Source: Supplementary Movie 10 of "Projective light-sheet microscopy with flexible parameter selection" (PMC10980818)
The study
The authors develop "props", a light-sheet method in which a chosen sub-volume of a sample, of adjustable depth and position, is projected optically into one camera image, while fluorescence from outside that sub-volume is rejected. They try it on cultured cells, zebrafish and Drosophila.

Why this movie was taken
To show long time-lapse imaging of early Drosophila development as single projections instead of full 3D stacks. The embryo expresses Gap43::mCherry, a membrane marker that outlines cells; no treatment is described. Embryos from a 90-min collection were aged 90-120 min at 25 °C, dechorionated and mounted ventral side down on a glass-bottom dish. One panel, shown in blue (brighter means more signal). Each frame is an oblique plane microscope projection through 4.2 µm of depth, exposure 926 ms, about one frame every 10 s; the printed clock runs from 00:00 to 26:30 (mm:ss). Scale bar 50 µm.

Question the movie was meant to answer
Can projection imaging follow cell outlines across the embryo over time, and what, if anything, changes in the shape and arrangement of the cells?

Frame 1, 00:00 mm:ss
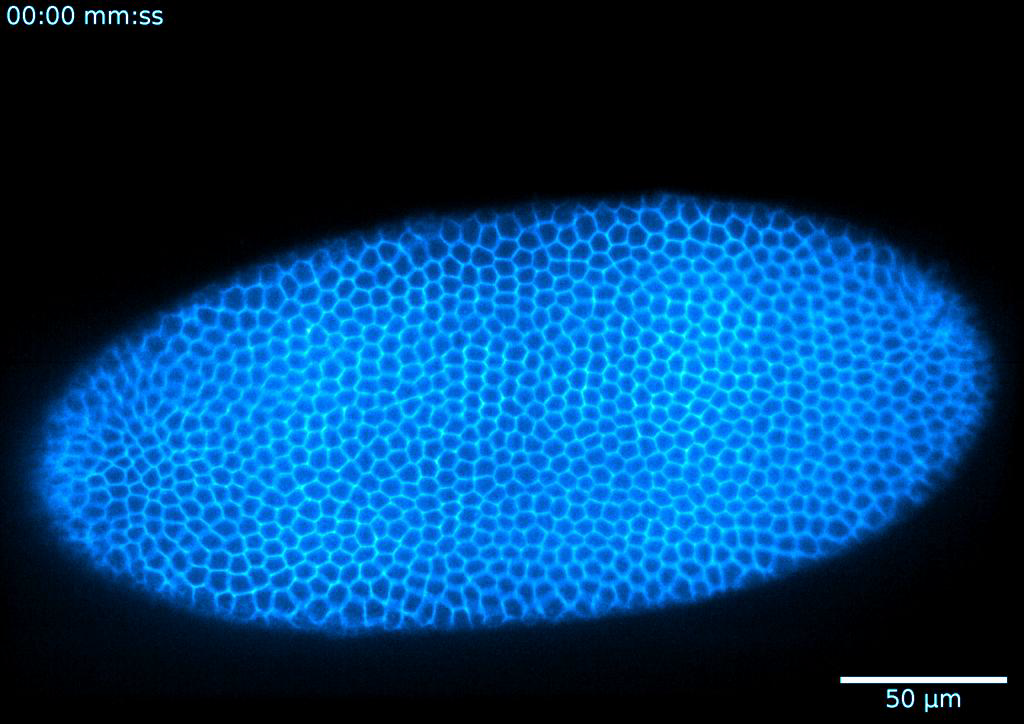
The system is the surface layer of an early fly embryo, in which nuclei divide in a shared cytoplasm before membrane encloses them individually. In nuclear cycle 14, known from other work, plasma membrane grows inward between some 6,000 nuclei, fed by vesicle delivery and organised by actomyosin at the furrow tips, to build one columnar epithelium. Gap43::mCherry anchors to membrane through its lipid tail, so it reports where cells border each other, not myosin or tension directly. Gastrulation normally follows: under Twist and Snail, ventral cells constrict their apices and fold inward as presumptive mesoderm. The movie asks whether these outlines can be followed as such shape changes arise.

At this moment the sheet is tightly packed and mostly hexagonal, with cells about 6 µm across, which fits cycle 14, probably late cellularization. The ventral mounting suggests we face the prospective mesoderm, yet no midline band of constricted cells or furrow is visible. The sheet in view is about 295 by 128 µm, much shorter than a whole embryo (roughly half a millimetre), so its two ends are probably where the curved surface leaves the thin slab rather than the true poles. Cells near both ends look narrower or more crowded, perhaps because the slab cuts that curve obliquely rather than because they are constricting. One section cannot show how deep the membranes reach, or whether the cells are closed basally.

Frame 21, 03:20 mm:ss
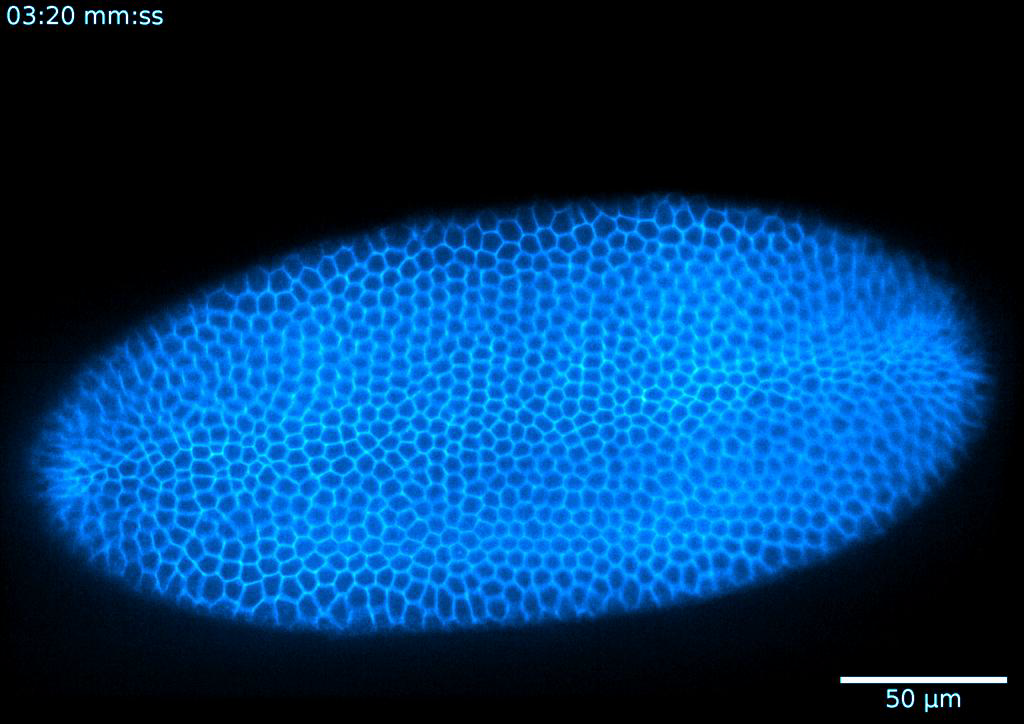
The ventral epithelium is starting to lose its uniformity, probably as prospective mesoderm cells begin constricting their apices at the onset of gastrulation. Small, closely packed cells now form a band along the long axis. It is clearest toward one end, where it became recognisable by about 01:40 and midline cell areas have since fallen from about 25 to 15-19 µm², and a weaker one runs in from the opposite end. The sheet is also shortening lengthwise: cells near the two ends have moved about 5 and 8 µm toward mid-trunk, while flank cells edge toward the midline. A contracting strip that pulls on its surroundings along both axes would do this.

In other studies, Twist and Snail targets activate Rho signalling, and pulsed medial actomyosin shrinks the apices; myosin is not labelled here. The mid-trunk cells remain fairly rounded, and no furrow has opened. The earlier suggestion that the crowding at the ends is only oblique sectioning now looks incomplete, since the pattern grows while the embryo's outline stays put. A change in the depth being sampled could still contribute, particularly where the flanks blur.

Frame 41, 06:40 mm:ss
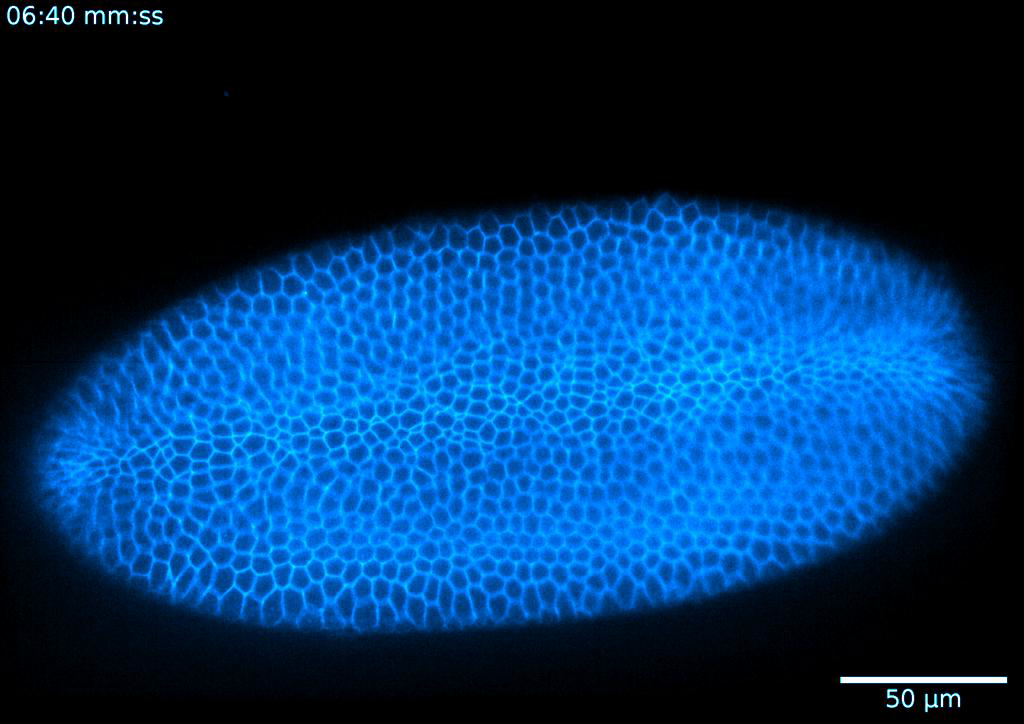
The presumptive mesoderm now behaves as one continuous domain, with apical constriction probably spreading through the mid-trunk. By about 05:30-06:10 the two bands have joined into a strip running the length of the sheet, roughly 30 µm wide at mid-trunk, while the embryo's outline barely changes. Within it, small, squeezed or angular apices sit beside larger ones, where the cells were more even at 03:20; the smallest rows have median areas near 20 µm², against 26-30 µm² beside the strip. This mosaic fits other studies, in which pulsed medial actomyosin makes some cells constrict ahead of their neighbours and a ratchet holds each gain. Those pulses are not resolved here.

The contraction is anisotropic. Since 00:00 the midline tissue has shortened by about 10% along the embryo, with both ends drawn in 11-14 µm, but by some 20-25% across. Toward the end with the weaker band, several midline cells are accordingly longer along the axis than across it. Higher tension along the axis, which in other work resists shortening lengthwise (PMC7054018), would explain both. Some adjacent flank cells look drawn toward the strip, though their blurring may partly mean their surfaces have left the projected slab. No furrow has opened, so contraction appears to be building before the sheet folds.

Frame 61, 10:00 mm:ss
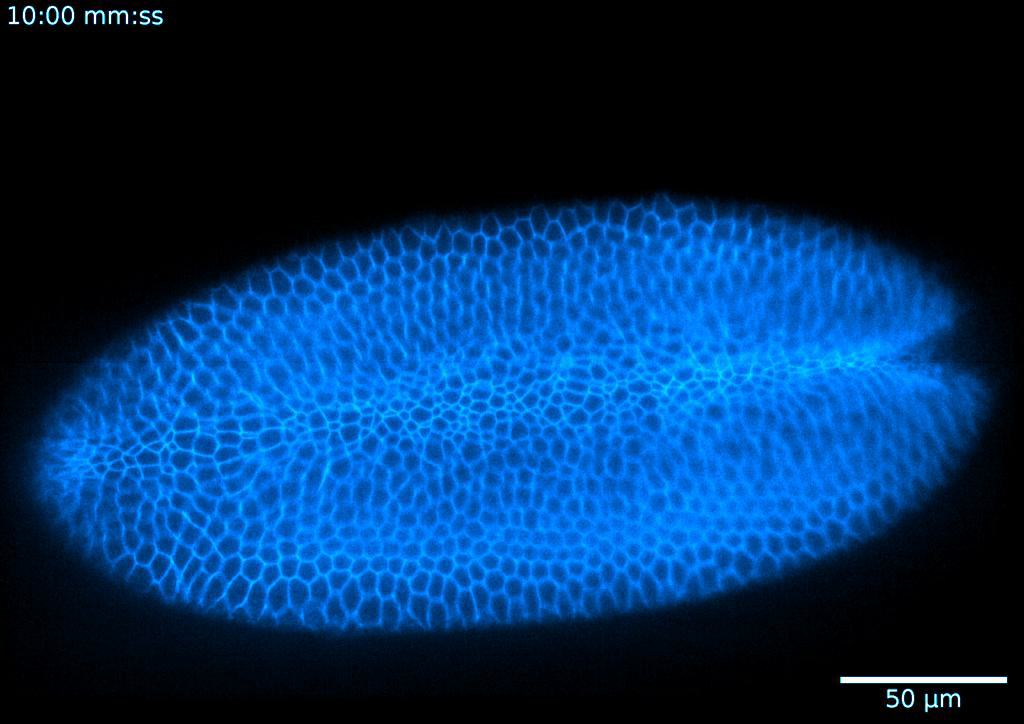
The prospective mesoderm is now passing from constriction to folding, beginning at one end of the imaged sheet. The midline tissue there narrows to a tight line of tiny apices, and a shallow dent at about 08:20 deepens by 10:00 into a cleft roughly 25-30 µm long, with a lip of flank epithelium on each side. Constricted apices and longer bases probably make the cells wedge-shaped, bending the sheet inward, though basal shape is not visible here.

Farther along the trunk, the strip remains a mosaic of small and larger apices with no open furrow. Beside it, many flank cells have become longer toward the midline, by about 1.25-1.3 times at mid-trunk and 1.5 times near the cleft, so they appear to be stretched passively as the strip contracts. They may include the outer mesoderm, since in other studies peripheral mesodermal cells elongate while the central ones constrict (PMC4846315). This supports a real pull behind the earlier flank changes.

The opposite end has no cleft. In other studies the furrow forms first and deepest at mid-embryo and then spreads toward the poles (PMC9187723). The early cleft may therefore partly be geometric: where the surface is about to leave the thin slab, a small dip is enough to empty the midline from view.

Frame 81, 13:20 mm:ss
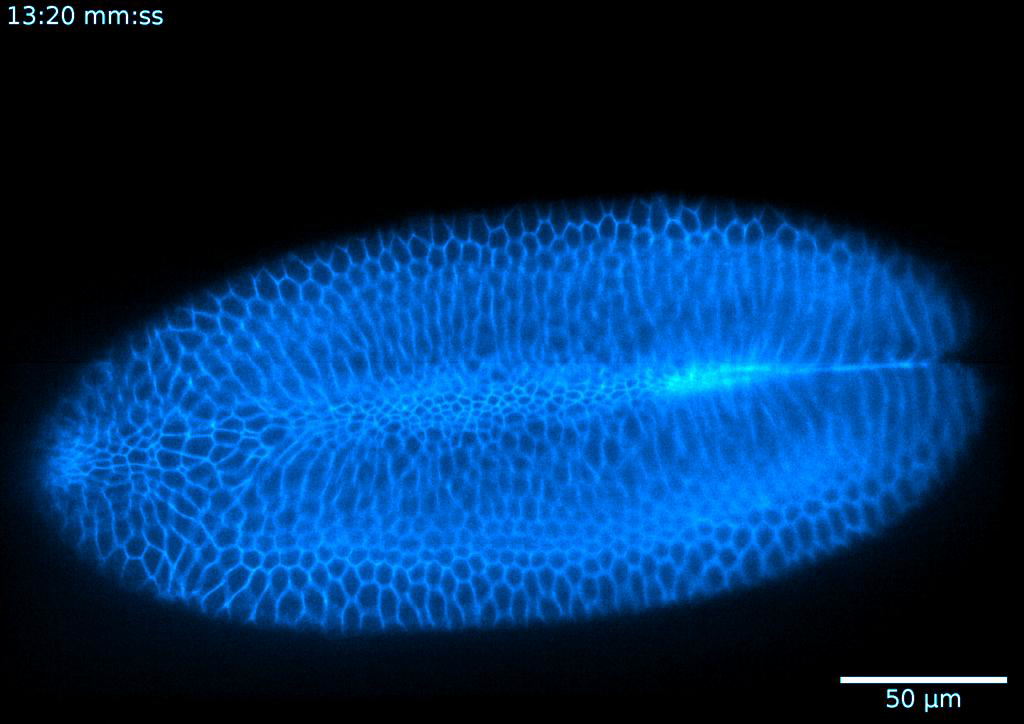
The presumptive mesoderm is now being internalised toward one end, and the flanking epithelium is closing over it. The cleft's lips draw together from about 11:10, then meet progressively toward that end after 12:10, leaving a thin seam about 50 µm long by 13:20. Meanwhile, a zone of intense Gap43 signal shifts some 30 µm toward mid-trunk, at roughly 0.4 µm per second, so folding is advancing along the axis. Crowded apices and steep, stacked membranes probably raise that signal, rather than new marker synthesis.

Ahead of this zone, the mid-trunk strip narrows to roughly 15-20 µm and its apices become smaller and more even, suggesting that lagging cells have caught up. Flank cells lengthen strongly toward the midline on both sides, as expected if they stretch to cover the area the constricting cells give up. Near the seam the flanks have moved inward by about 10 µm on each side, roughly twice as far as at mid-trunk, so surface cells follow where the mesoderm has already folded.

Near the opposite end, larger cells fan out from the strip's end and separate it from crowded terminal cells, so strong, sustained constriction stops short there.

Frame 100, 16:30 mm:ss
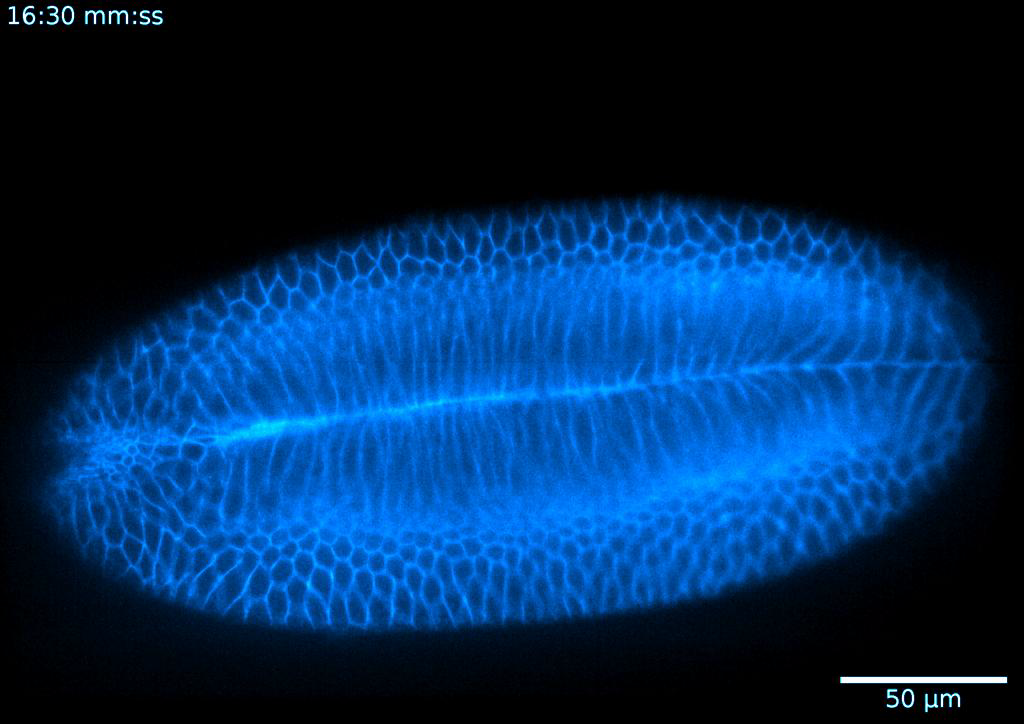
The presumptive mesoderm has now left the surface along most of the trunk, and the flanking cells meet over it in a seam roughly 225 µm long. Mid-trunk folding is a wave that accelerates: the front of intense Gap43 signal advances at about 0.4 µm per second until 13:40, then sweeps some 80 µm between 14:20 and 15:20, about 1.3 µm per second, before slowing again. The strip behind it thins from about 15 µm to 6 µm over the next one to two minutes, earlier on the side already folded. Two lips remain briefly at 15:30 and close by about 16:20, so closure still runs from the first end toward the other. Such an acceleration fits a mechanically linked sheet that buckles once it has contracted far enough; other studies describe a rapid transition of this kind (PMC9081377). The fading band fits apices sinking out of the thin slab, not membrane loss.

Flank cells now stretch right up to the seam, and more rows of rounded lateral cells come into view as tissue on both sides moves about 9 µm ventrally. The nearest stretched cells may be the last mesoderm, with ectoderm drawn in behind them.

The furrow now ends about 25 µm beyond the strip's 13:20 limit. Only a few of the larger cells remain between it and the crowded terminal cells; they may have been pulled in or constricted late.

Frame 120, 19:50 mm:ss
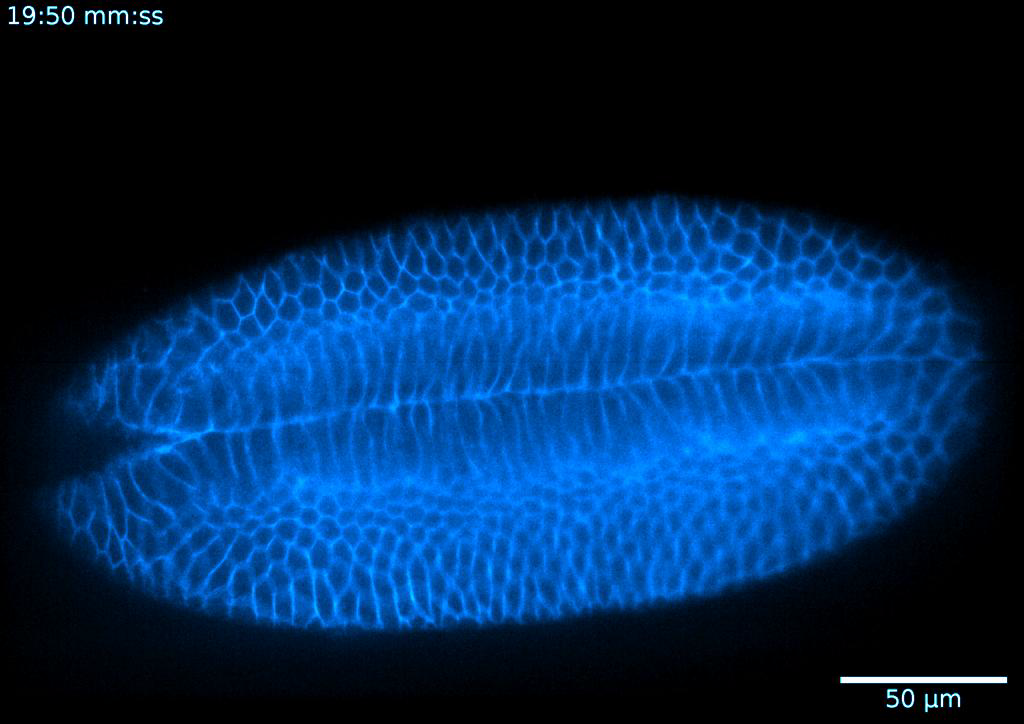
The crowded terminal tissue now folds in and joins the end of the ventral furrow, while the trunk mesoderm stays closed beneath its seam. Between 17:00 and 17:40 the last larger cells between the two disappear and tiny terminal apices merge with the furrow's intense Gap43 tip. From about 17:20 a cleft opens behind it, reaching 35-40 µm by 19:50, with flank cells stretched toward its lips. These cells stayed at the surface through the main folding, so they are probably a separate domain. In this study's myosin-labelled embryo, a matching domain with strong apical myosin folds last and lies beyond what looks like the cephalic furrow. By analogy this is the anterior end, and the cells may be anterior midgut primordium; no marker confirms it here.

Along the trunk the sheet now lengthens. Tissue moves about 13-17 µm toward the first-folding end and about 10-13 µm toward the terminal cleft, stretching the trunk between by roughly 12%. In other studies germband cells move ventrally and then posteriorly (PMC11081494), so this probably marks early axis extension, with the terminal fold pulling the other way.

The Gap43 seam thins as the folded apices probably sink further. The stretched flank zone narrows by roughly a quarter to a third, while ectoderm on each side moves 8-10 µm toward the midline. Convergence while stretched cells shorten explains this, although cells rising back into the slab could contribute.

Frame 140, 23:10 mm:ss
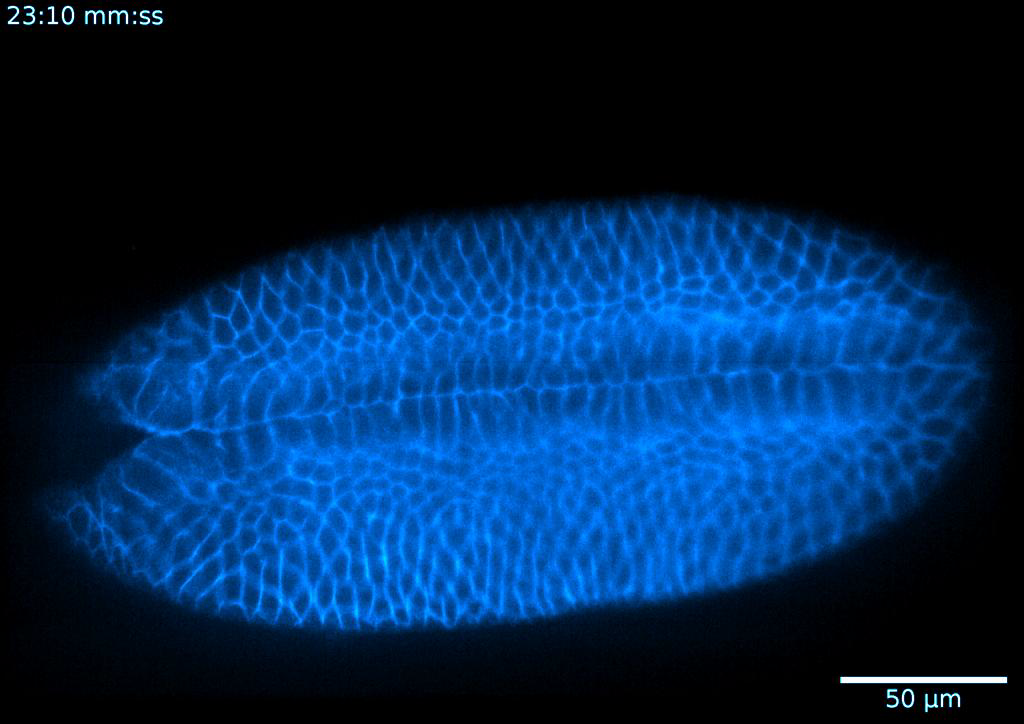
The ectoderm is both lengthening along the embryo and recovering from mesoderm internalisation. Trunk tissue keeps flowing toward the first-folding end, by about 5 µm at mid-trunk and 15 µm near that end, so the region between lengthens by roughly another 10%. This sustained flow, with the outline fixed, fits germband extension, which in other studies moves posteriorly through cell intercalation plus elongation driven partly by a pull from the posterior endoderm (PMC11081494). It makes the first-folding end probably posterior. Neighbour exchanges are not followed individually here, and clear divisions are not evident.

At the same time, cells stretched beside the seam are probably regaining compact apices as lateral tissue converges by a further 6-9 µm on each side. The stretched zone at mid-trunk narrows gradually from about 55 to 35-40 µm, while small rounded cells appear where stretched ones lay. It narrows less toward the first-folding end. Some cells may instead have risen into the projected slab.

The seam stays closed and becomes a fine, slightly kinked line, with flank cell borders ending on it from both sides. This suggests direct contact between the two rows bordering the former mesoderm, which in other studies become mesectoderm, although no fate or adhesion marker confirms it.

At the terminal cleft, the intense Gap43 wedge between the lips disappears and their meeting point moves roughly 15 µm outward, leaving a shorter notch. The crowded apices have probably sunk out of view as the lips rolled inward.

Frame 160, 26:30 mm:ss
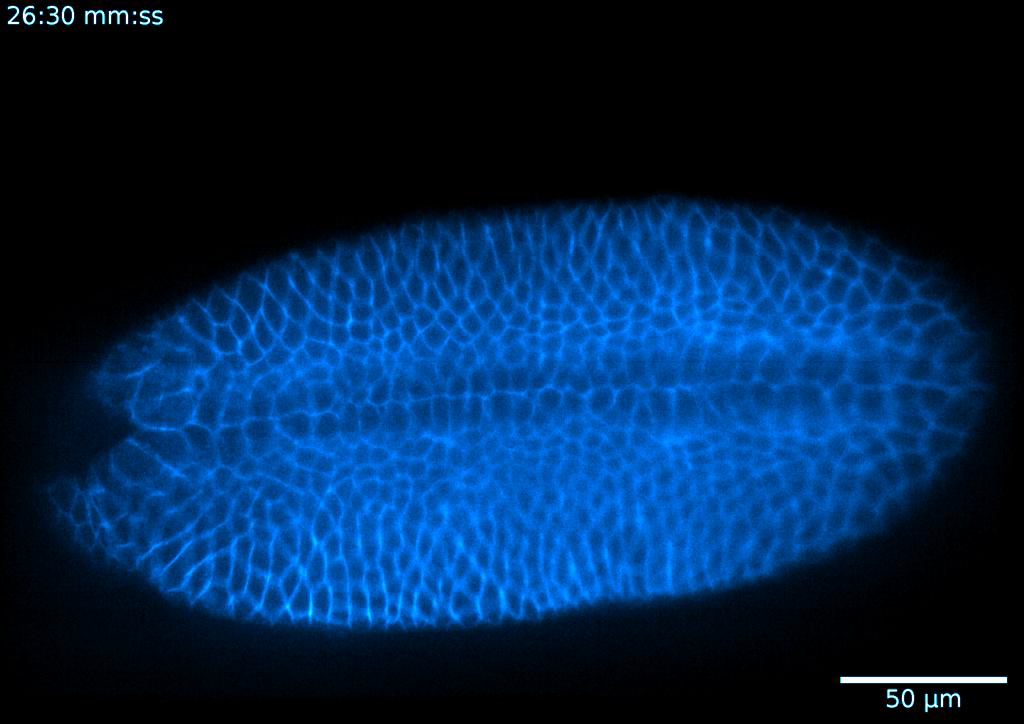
The ventral ectoderm continues to lengthen along the embryo while its cells relax from their stretched state. Trunk tissue still flows toward the first-folding end, by about 6 µm at mid-trunk and 17 µm near that end, adding roughly another 10% in length, as expected of germband extension. Convergence toward the midline meanwhile slows to about 3-5 µm on each side, so the inward pull is probably declining.

The stretched zone narrows gradually to about 25-30 µm across both mid-trunk and the first-folding end, with no abrupt step. Cells bordering the seam become shorter across the axis and broader along it, so many approach compact, rounded shapes. Cortical tension could restore these shapes as the pull falls, and the lengthwise stretch would broaden them along the axis. Cells rising into the slab may still contribute. In other studies of this membrane marker, ectoderm cells likewise stop stretching toward the midline and then shorten during the first ten minutes of germband extension (PMC11081494).

The seam stays closed, but its straight line becomes scalloped, especially from mid-trunk to the terminal cleft. Rounded cells now alternate along it, consistent with the two apposed rows fitting together as one midline. The terminal notch becomes slightly shallower.

I cannot follow clear neighbour exchanges or divisions, so how much of the lengthening comes from intercalation is open. The projection therefore captures constriction, folding, closure, axial extension and partial shape recovery, but not the forces or internal shapes behind them.

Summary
The early fly embryo internalises its mesoderm by contracting a ventral strip of one continuous epithelium until the sheet folds, then begins to lengthen. Gap43::mCherry shows the cell borders. At 00:00 the cells are mostly even polygons about 6 µm across. By 06:40 a strip of small, uneven apices runs along the midline, and the sheet has shortened about 10% lengthwise but 20-25% across, consistent with the apical constriction that Twist, Snail, Rho and myosin drive in other studies. A cleft opens at one end by 10:00 and is a closed seam by 13:20, while flank cells stretch toward the shrinking midline. The fold then accelerates through mid-trunk, and its lips close by about 16:20. Crowded cells at the opposite end fold separately, opening a cleft from about 17:20. From 16:30 to 26:30 the trunk lengthens by roughly 10% every three minutes, flowing toward the first-folding end as in germband extension, while lateral ectoderm converges and cells beside the seam round up. Cell depth, myosin and force are not visible, so the mechanical explanation rests on prior work.

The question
Partly, and clearly for the main shape changes. Single projections follow the cell sheet throughout, showing even packing (00:00), midline narrowing (06:40), flank stretching and a partial furrow (13:20), a trunk-length seam (16:30), axial flow (from 16:30), and rounder midline neighbours (26:30). Outlines are sharp enough to compare shapes in much of the sheet, but they blur in the flanks, near the ends and at the fold, where tissue tilts or leaves the thin slab. Patches of cells can be followed for minutes, but individual cells cannot be followed everywhere, and neighbour exchange is not established. The view covers only about 295 µm of the embryo's length. Fold depth and basal shape remain unknown, and some apparent shape changes may reflect the depth sampled.

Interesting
First, the fold front creeps at about 0.4 µm per second, then sweeps some 80 µm of mid-trunk in about a minute (14:20-15:20). This could mean that a contracted sheet buckles past a threshold. I am confident of the acceleration, less of the mechanism. The start at one end differs from published whole-embryo work, where mid-embryo leads (PMC9187723), and may partly come from the surface leaving the slab there; this study's myosin-labelled embryo shows a similar order. Volumetric imaging with labelled myosin and laser cuts ahead of the fold would test it.

Second, the terminal cells crowd early but fold only after the trunk, with larger cells between them at 13:20. Flow toward the other end, and comparison with the myosin-labelled embryo, suggest they are anterior, perhaps the anterior midgut primordium. The delay is clear, the identity uncertain. Huckebein and Snail reporters, and torso mutants, would test it.

Third, axial flow rises during closure, before flank cells have recovered their shape, so mesoderm pull and axis extension overlap. Whether cell elongation or neighbour exchange supplies the lengthening is unknown. Surface-corrected 3D tracking in normal and twist embryos would separate these.

